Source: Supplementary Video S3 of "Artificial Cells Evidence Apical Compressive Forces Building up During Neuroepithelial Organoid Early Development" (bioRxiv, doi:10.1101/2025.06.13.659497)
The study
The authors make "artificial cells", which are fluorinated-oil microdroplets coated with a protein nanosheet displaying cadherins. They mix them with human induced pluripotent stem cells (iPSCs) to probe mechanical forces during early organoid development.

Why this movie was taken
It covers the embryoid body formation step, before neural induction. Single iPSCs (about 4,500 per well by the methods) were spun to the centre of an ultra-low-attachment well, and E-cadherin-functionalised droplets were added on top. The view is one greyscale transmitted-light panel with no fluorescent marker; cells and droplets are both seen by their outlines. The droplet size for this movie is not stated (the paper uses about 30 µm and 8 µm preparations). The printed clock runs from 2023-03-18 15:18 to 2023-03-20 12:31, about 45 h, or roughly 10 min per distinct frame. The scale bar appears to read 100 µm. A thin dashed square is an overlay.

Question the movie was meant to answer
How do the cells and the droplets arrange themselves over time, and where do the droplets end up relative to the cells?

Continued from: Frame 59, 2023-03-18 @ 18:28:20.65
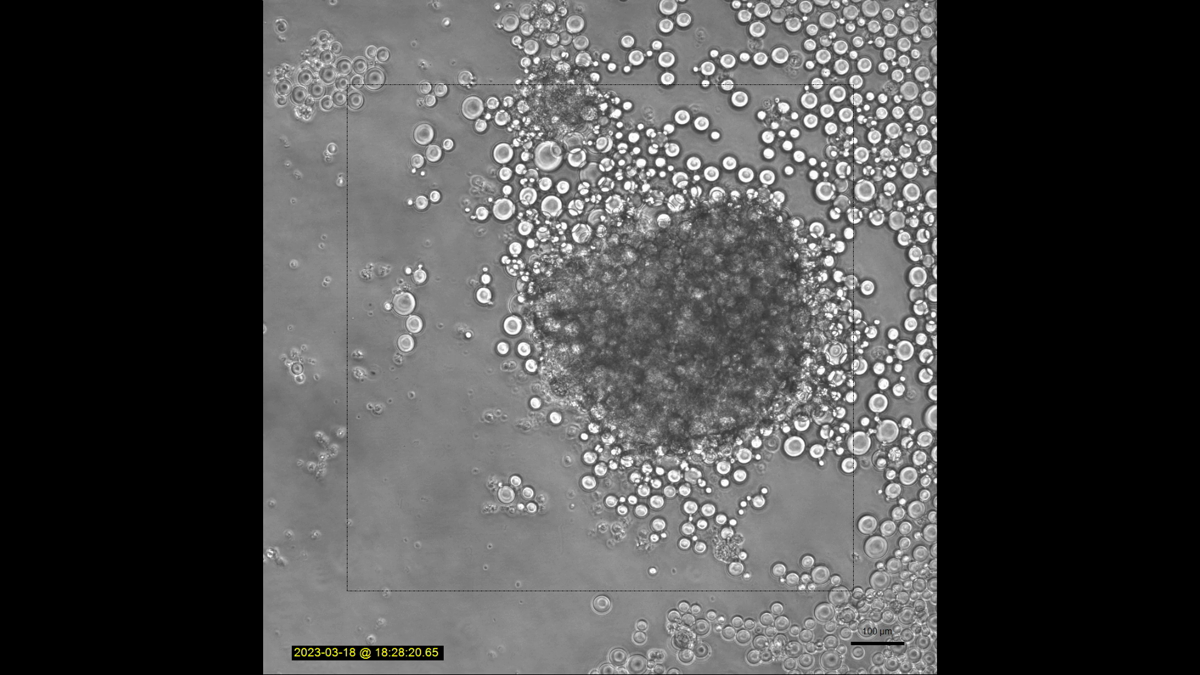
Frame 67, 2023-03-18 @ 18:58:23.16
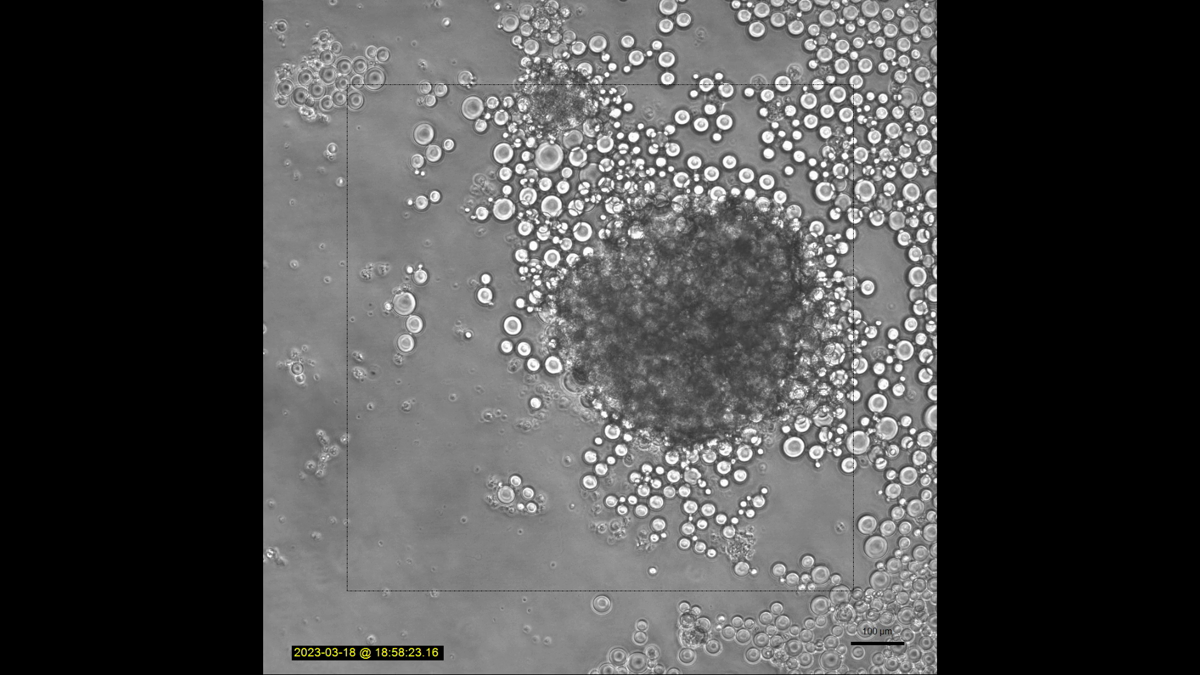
The iPSC aggregate is still rounding up and shedding part of its droplet fringe. Its left and lower-left flanks retreat by a further 50 µm or so and the bottom by about 20 µm, while the right again hardly moves, so tension is drawing in the most extended side. At the upper left, more droplets stand clear where blurred tissue lay, supporting passive exposure as cells contract past them.

One of the two droplets I described as left behind at the lower left moves inward by roughly 45 µm within ten minutes, then blurs into the tissue edge; its neighbour stays put. My earlier reading was therefore too simple: a visible gap does not prove detachment, and a thin cell process or tether probably reeled this one in. A newly sharp droplet beside the left flank instead suggests release and settling.

A loose droplet chain above the mass also shifts by tens of micrometres, perhaps pulled by small attached cell groups, although local flow is possible. Many droplet-like spots remain within the core's outline, at unresolved depth.

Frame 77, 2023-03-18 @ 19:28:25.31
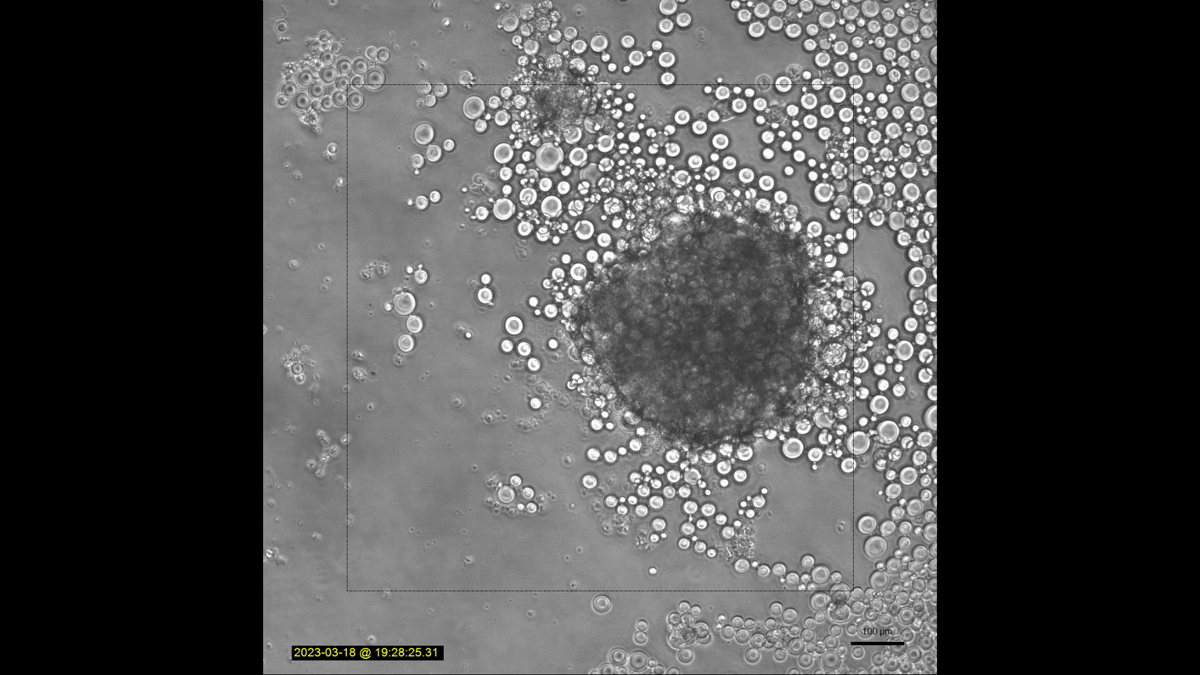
The iPSC aggregate is still compacting and is now nearly round, roughly 450 µm across. Its left and lower-left flanks retreat by about 40 to 50 µm and its top by some 25 µm, while the bottom and right barely change, so tension is still reshaping the most extended side. Along the upper left, the dense tissue pulls out of what was the cell-poor notch and leaves a wider belt of sharp droplets, many patterned with small bodies. That again fits cells preferring each other and contracting past their passive partners.

Capture continues alongside shedding. A droplet standing clear of the left flank keeps still for twenty minutes, then leaves its place within ten; it is probably the one now set into the edge. The smaller droplet beside it stays, which favours an individual cell tether over flow. Faint, droplet-sized round outlines persist across the darkening core, so full sorting to the surface is not shown; their depth is unresolved.

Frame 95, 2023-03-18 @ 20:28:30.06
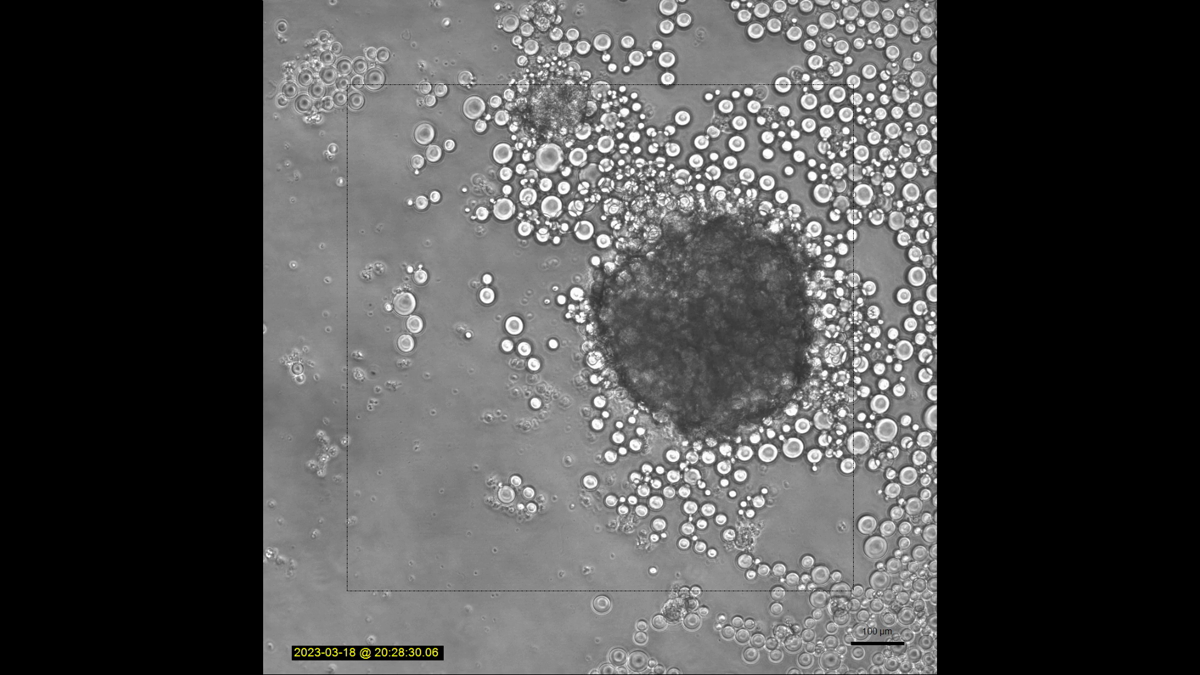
The iPSC aggregate is nearing the end of its fast rounding. Its pointed left flank draws in by about 35–40 µm, almost all within the first half hour, then nearly stops. This suggests cortical tension has erased the most extended side and is now balanced by resistance from packed cells. The roughly 400 µm mass has a darker, more continuous outer rim, as expected of a cohesive tissue.

Droplets at the left tip ride in with it while loose ones nearby stay still, so some rim attachment persists. Along the lower-left and lower-right edges, newly sharp droplets appear where blurred tissue or fringe lay, extending the shedding. Droplet-like outlines inside the core become harder to see, but greater opacity could hide droplets still buried there.

The upper lobe remains separate. A small satellite near the bottom of the field condenses and shifts about 40 µm, apparently with droplets in tow, so even small cell groups probably gather droplets by local traction.

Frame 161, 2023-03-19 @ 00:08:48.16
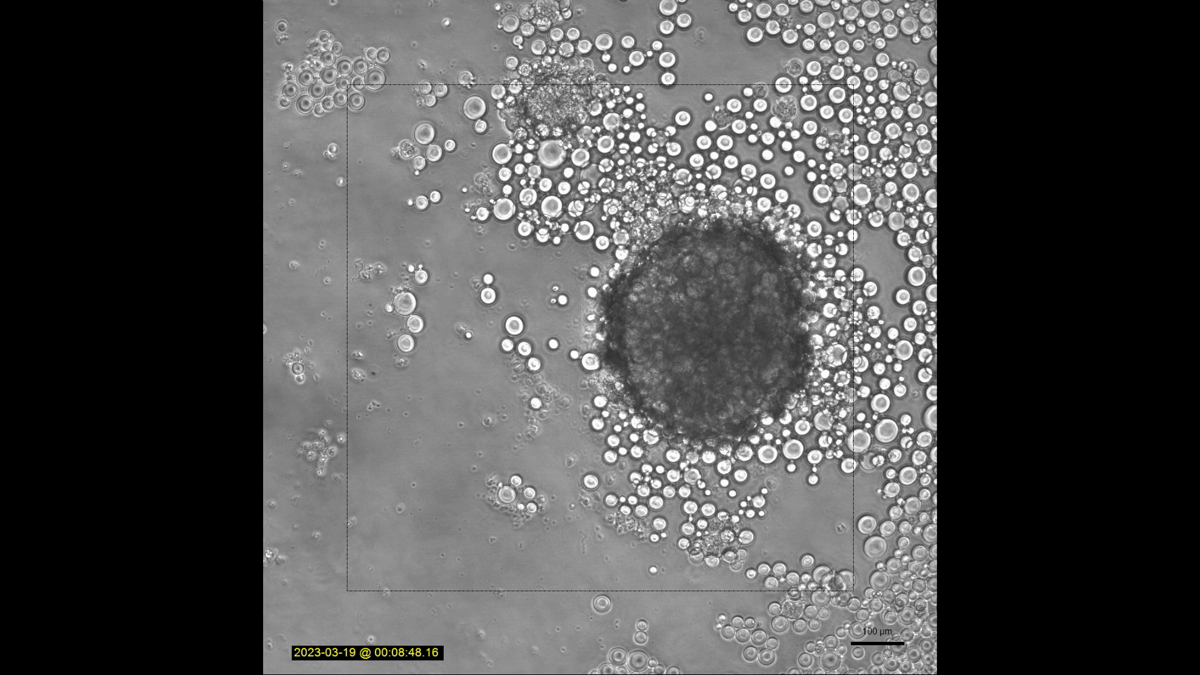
The main embryoid body has passed from fast collective contraction into slow remodelling. Its left flank draws in by only about 20 µm in over three and a half hours, and its pointed lower edge and flattened upper left round off within a roughly 400–430 µm outline. A band about 40 µm wide darkens along the left flank within the first hour and persists, probably because the last thin edge to be drawn in has become a steep, multilayered wall. Cortical tension is now probably close to balanced by the packed cells' resistance. Rounded outlines show in the core, but could be cells or droplets.

Rim shedding continues: early on, a droplet set into the left edge becomes sharp and stays put while tissue recedes from it, so even apparently embedded rim droplets can be lost.

Small cell groups remain more mobile. The lowest satellite travels over 100 µm and meets its neighbour, and the droplets around it leave too, most likely towed. Fusion is favoured by cell–cell adhesion; the cells may be pulling on droplets as footholds. The upper lobe becomes paler and broader instead of tightening further, perhaps because its cells spread over droplets, although cell loss could look similar.

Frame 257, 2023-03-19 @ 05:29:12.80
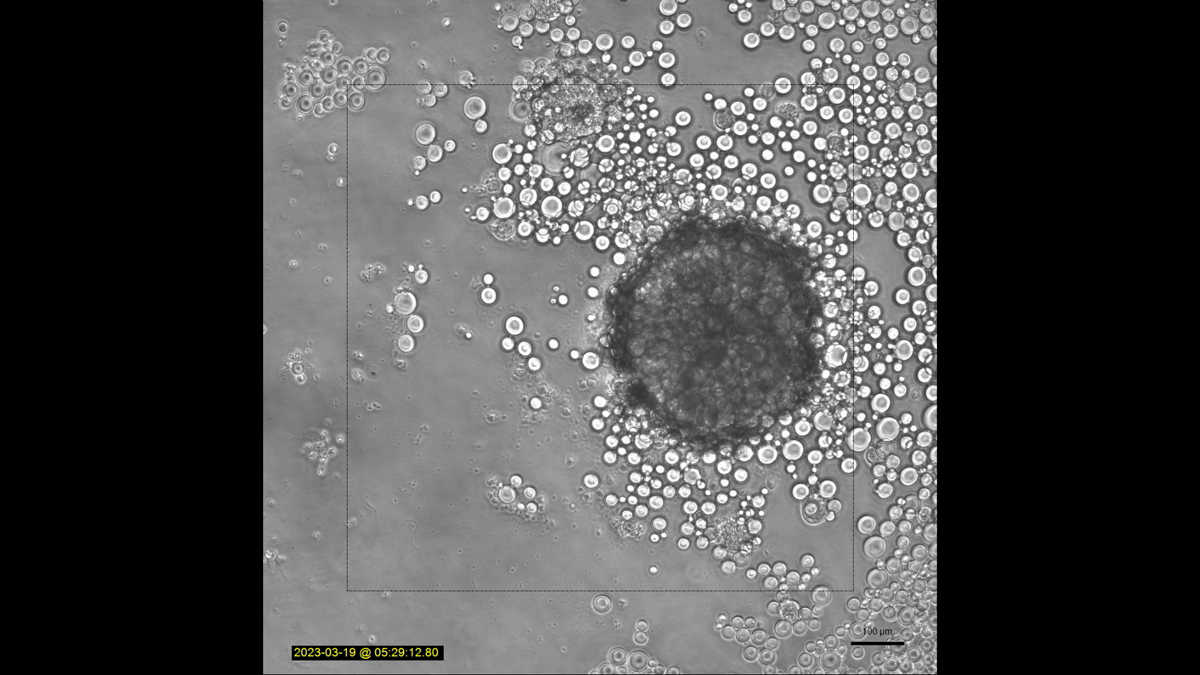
The main embryoid body has stopped compacting and, late in this interval, begins to enlarge very slightly. Its outline is steady until about 03:00, then gains roughly 3% in area, too little yet to separate cell division from slight flattening. It also shifts roughly 10–15 µm to the right: its left side leaves the stationary shed droplet further behind as the right side closes on loose droplets that barely move. A dense knot grows on the lower-left rim within the first few hours and then persists; local cell piling is likely, though dying cells or trapped material could look similar.

The upper lobe now engages droplets more actively. It broadens and shifts toward the main mass while developing a dense centre. Droplets along its margin, including the large one below, lose focus although neighbours stay sharp, suggesting cells cover or lift them. This favours spreading over droplets rather than the cell loss I left open.

Near the bottom right, a small cell-bearing cluster travels about 130 µm toward the main body over several hours and ends with droplets beside it, consistent with cell traction on droplets. The main body still gains no obvious new droplets; most remain a surrounding bed, and any buried ones cannot be resolved.

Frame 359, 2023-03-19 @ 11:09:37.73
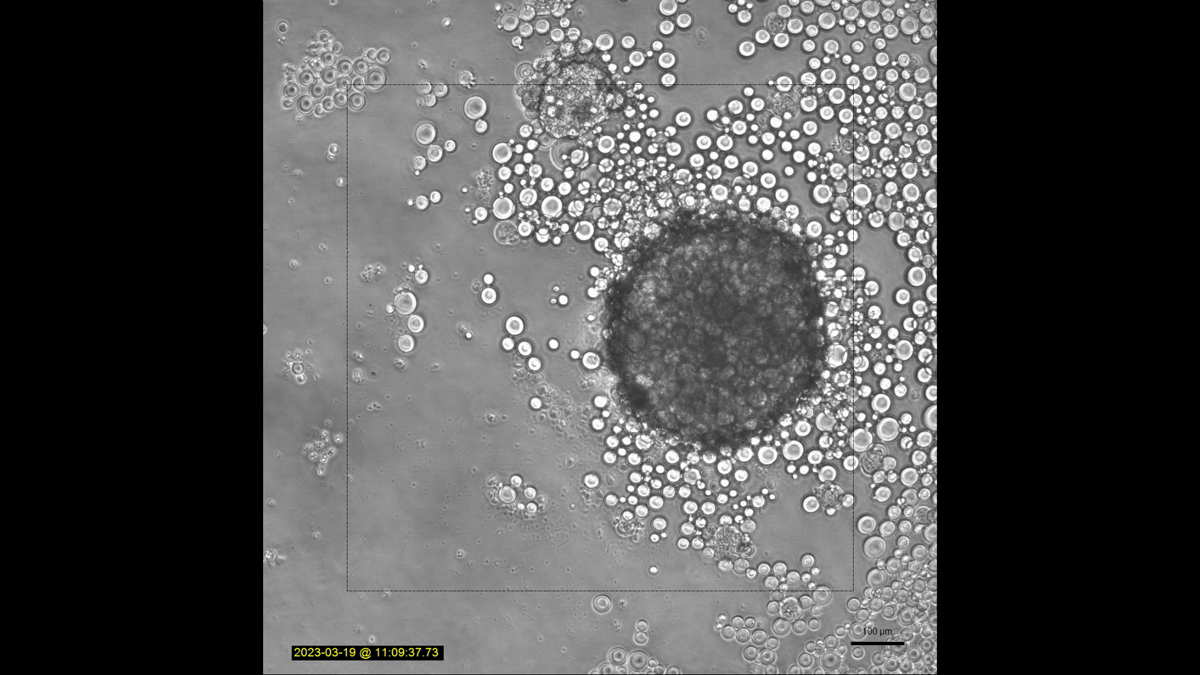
The main embryoid body is no longer just holding its size: it expands slowly and steadily while its surface tension smooths remaining irregularities. Its mean diameter rises from about 428 to 443 µm, some 7% in area, with most of the advance on the right. Cell division probably now outweighs compaction, though slight flattening could also widen it. Its lower-left notch fills as the dense knot, which protruded for several hours, becomes almost flush with the rim. Reabsorption suggests a cohesive cell pile rather than loosely trapped material, though dead cells could be included.

The upper lobe reverses its earlier broadening: a dark margin curves over its top by about 08:00, and between 10:09 and 11:00 it rounds into a sharply bounded aggregate roughly 140 µm wide. Bright droplet-like spheres lie within its outline, so its cells may have gathered droplets as they compacted, or merely sit above or below them.

Small satellite groups also tighten, and one at the lower right shifts about 35 µm as adjoining droplets rearrange, consistent with traction. Around the main body, droplets mostly keep their places, touching or bordering it without visible new uptake.

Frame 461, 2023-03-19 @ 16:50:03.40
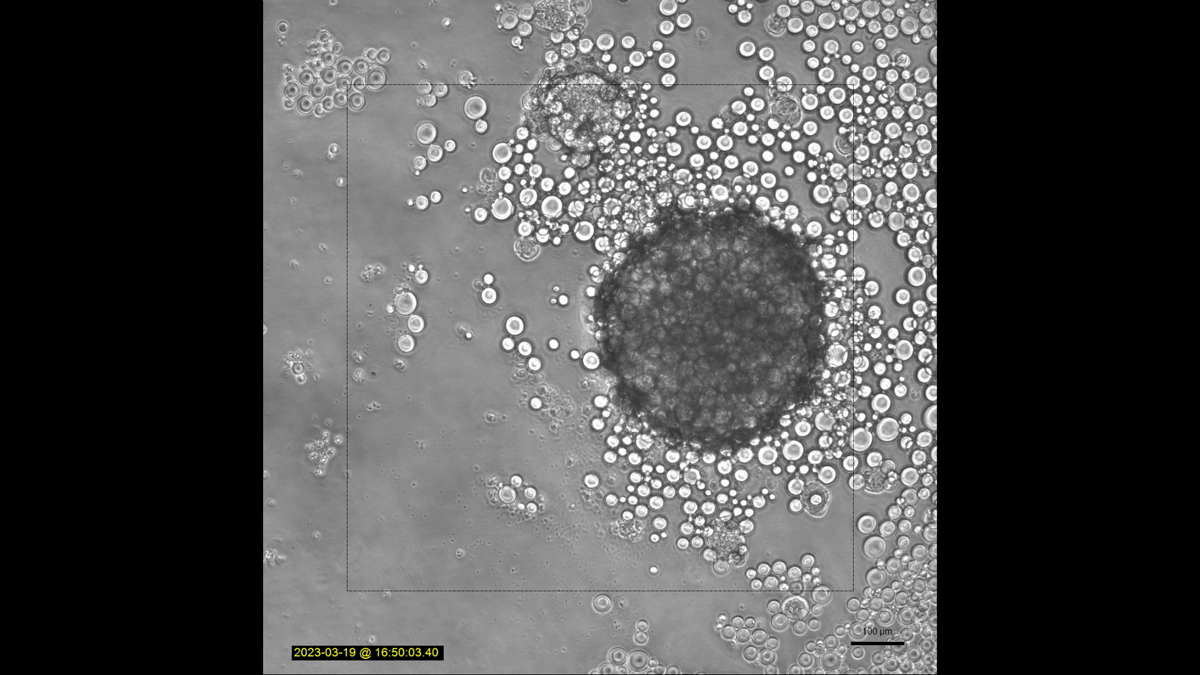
The main embryoid body keeps expanding at the same slow, steady pace. Its left flank and top each advance by roughly 10 µm while the right and bottom gain only a few, raising its mean diameter from about 443 to 456 µm. Cell division is still the likeliest cause, with flattening not excluded. Its edge approaches the left-hand droplet it had receded from, which stays put, so renewed contact comes from the tissue's growth rather than droplet recruitment.

Round outlines about 20–30 µm wide become clearer across the core. Many look too large for single iPSCs and match the droplets, but they could be embedded or underlying; sharper focus alone could reveal them.

The upper lobe's tight rounding was temporary. It loosens to about 180 µm and its lower edge reaches over droplets toward the main body. Around 13:10–13:20 that edge advances and the large blurred droplet below it disappears from view, while loose droplets nearby stay sharp. The lobe has probably covered or lifted it, which fits cells spreading on droplets better than a focus change.

Several granular satellites become smooth-edged and round, one enclosing a droplet in projection. Small groups may wrap droplets, although tiny cysts could look similar.

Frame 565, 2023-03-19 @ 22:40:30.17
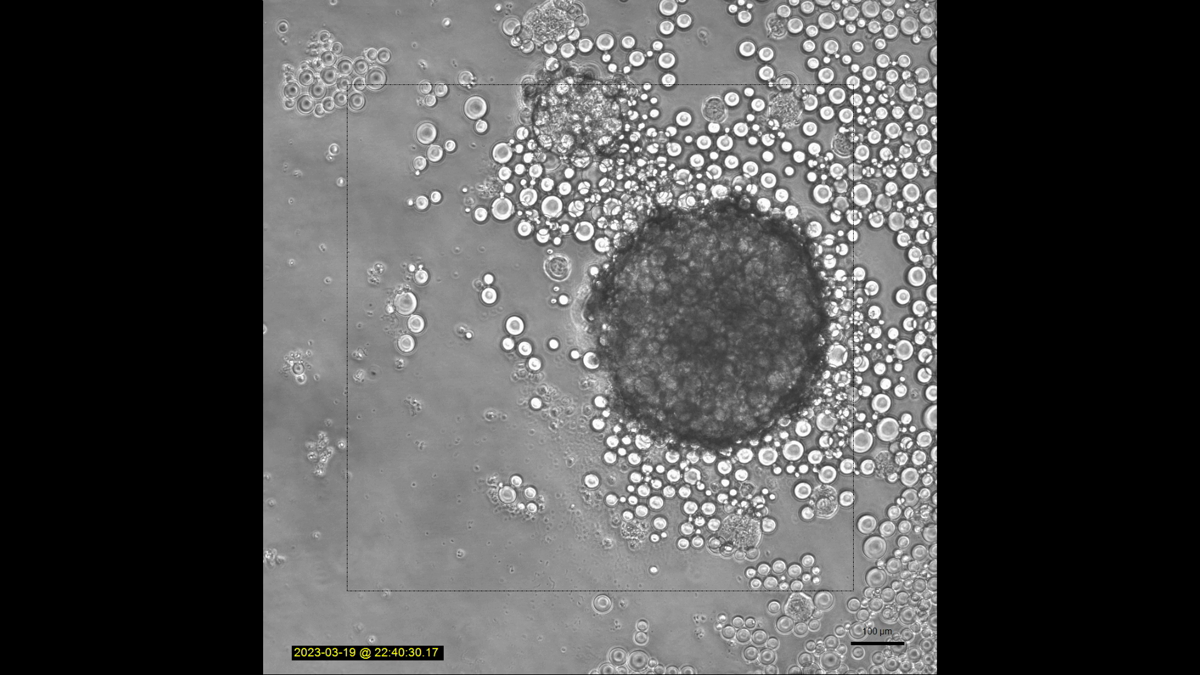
The main embryoid body is still expanding slowly, probably through cell division with some flattening. Its left flank advances another 15–20 µm and its top by 10 µm or more, while the bottom holds, widening it to roughly 450 µm. Along the top, dark irregular tissue projects between and against droplets that stay in place. The surface cells are probably spreading around or over their neighbours rather than hauling them in. The core's round outlines become less distinct, so droplet content inside remains unresolved.

Small cell groups are more mobile. A smooth, round one above the left flank stays still for about three hours, then moves some 95 µm toward the main body in under an hour and drifts back by about 20 µm. It leaves its former droplet neighbours behind; the partial return suggests it broke a contact and drifted or rolled rather than being pulled in.

At the lower right, the group that seemed to enclose a droplet wanders by about 40 µm and partly back, and the droplet stays within its outline throughout, fading as the group turns granular near the end. Moving together for hours strengthens the wrapping interpretation and argues against chance overlap, though the droplet could still be held on the group's upper or lower surface.

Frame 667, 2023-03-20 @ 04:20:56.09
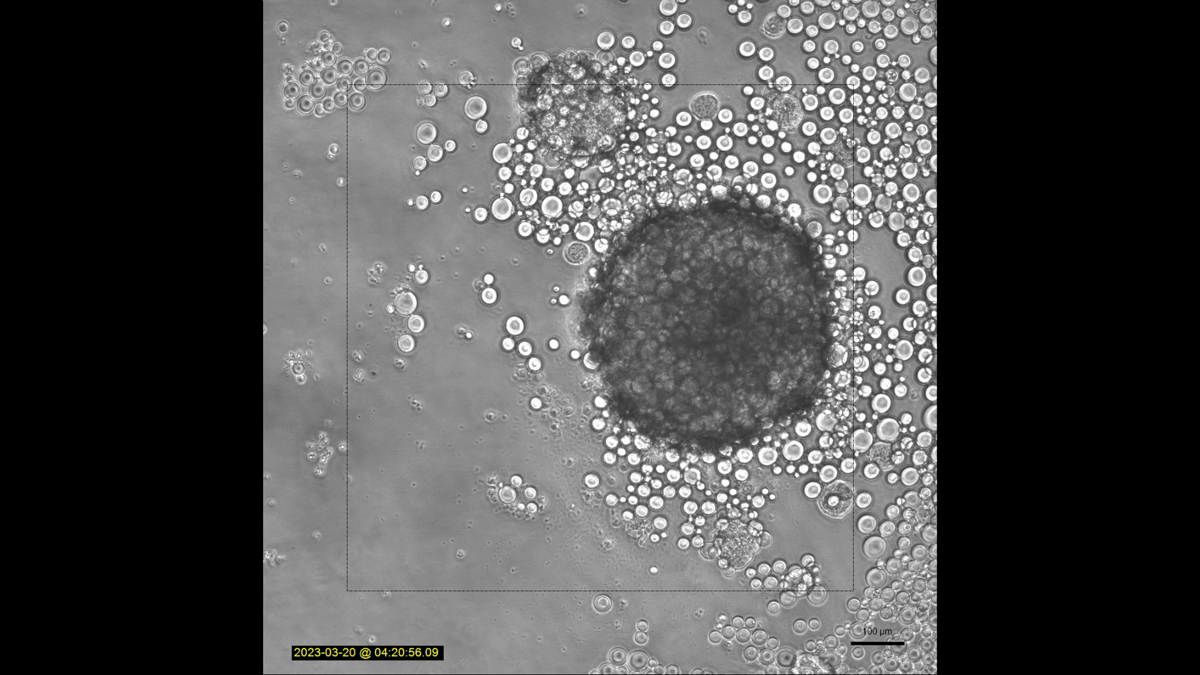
The main embryoid body keeps growing outward, probably through cell division with some flattening. It widens from roughly 450 to 470 µm, advancing on both flanks, and its edge begins to overlap a droplet at the upper right and to cover much of one on the left. These droplets hardly move, so the tissue is reaching them rather than pulling them in; overlap alone does not show engulfment.

Small cell groups still rearrange more. Within about three hours, the satellite above the upper lobe draws down and joins it, and several neighbouring droplets also leave their places, consistent with fusion by cell–cell adhesion and traction on attached droplets. The lobe remains studded with droplet-like spheres. The round group by the left flank travels about 60 µm to the main body's droplet fringe, lingers there for some three hours, then backs off by about 20 µm without merging, so its contact is weak.

At the lower right, the group rounds up around its droplet, which brightens and stays within the outline as the pair shifts by tens of micrometres. Carriage of this droplet by the cells is now likely, though it could lie above or below them. The main body's internal droplet content remains unresolved.

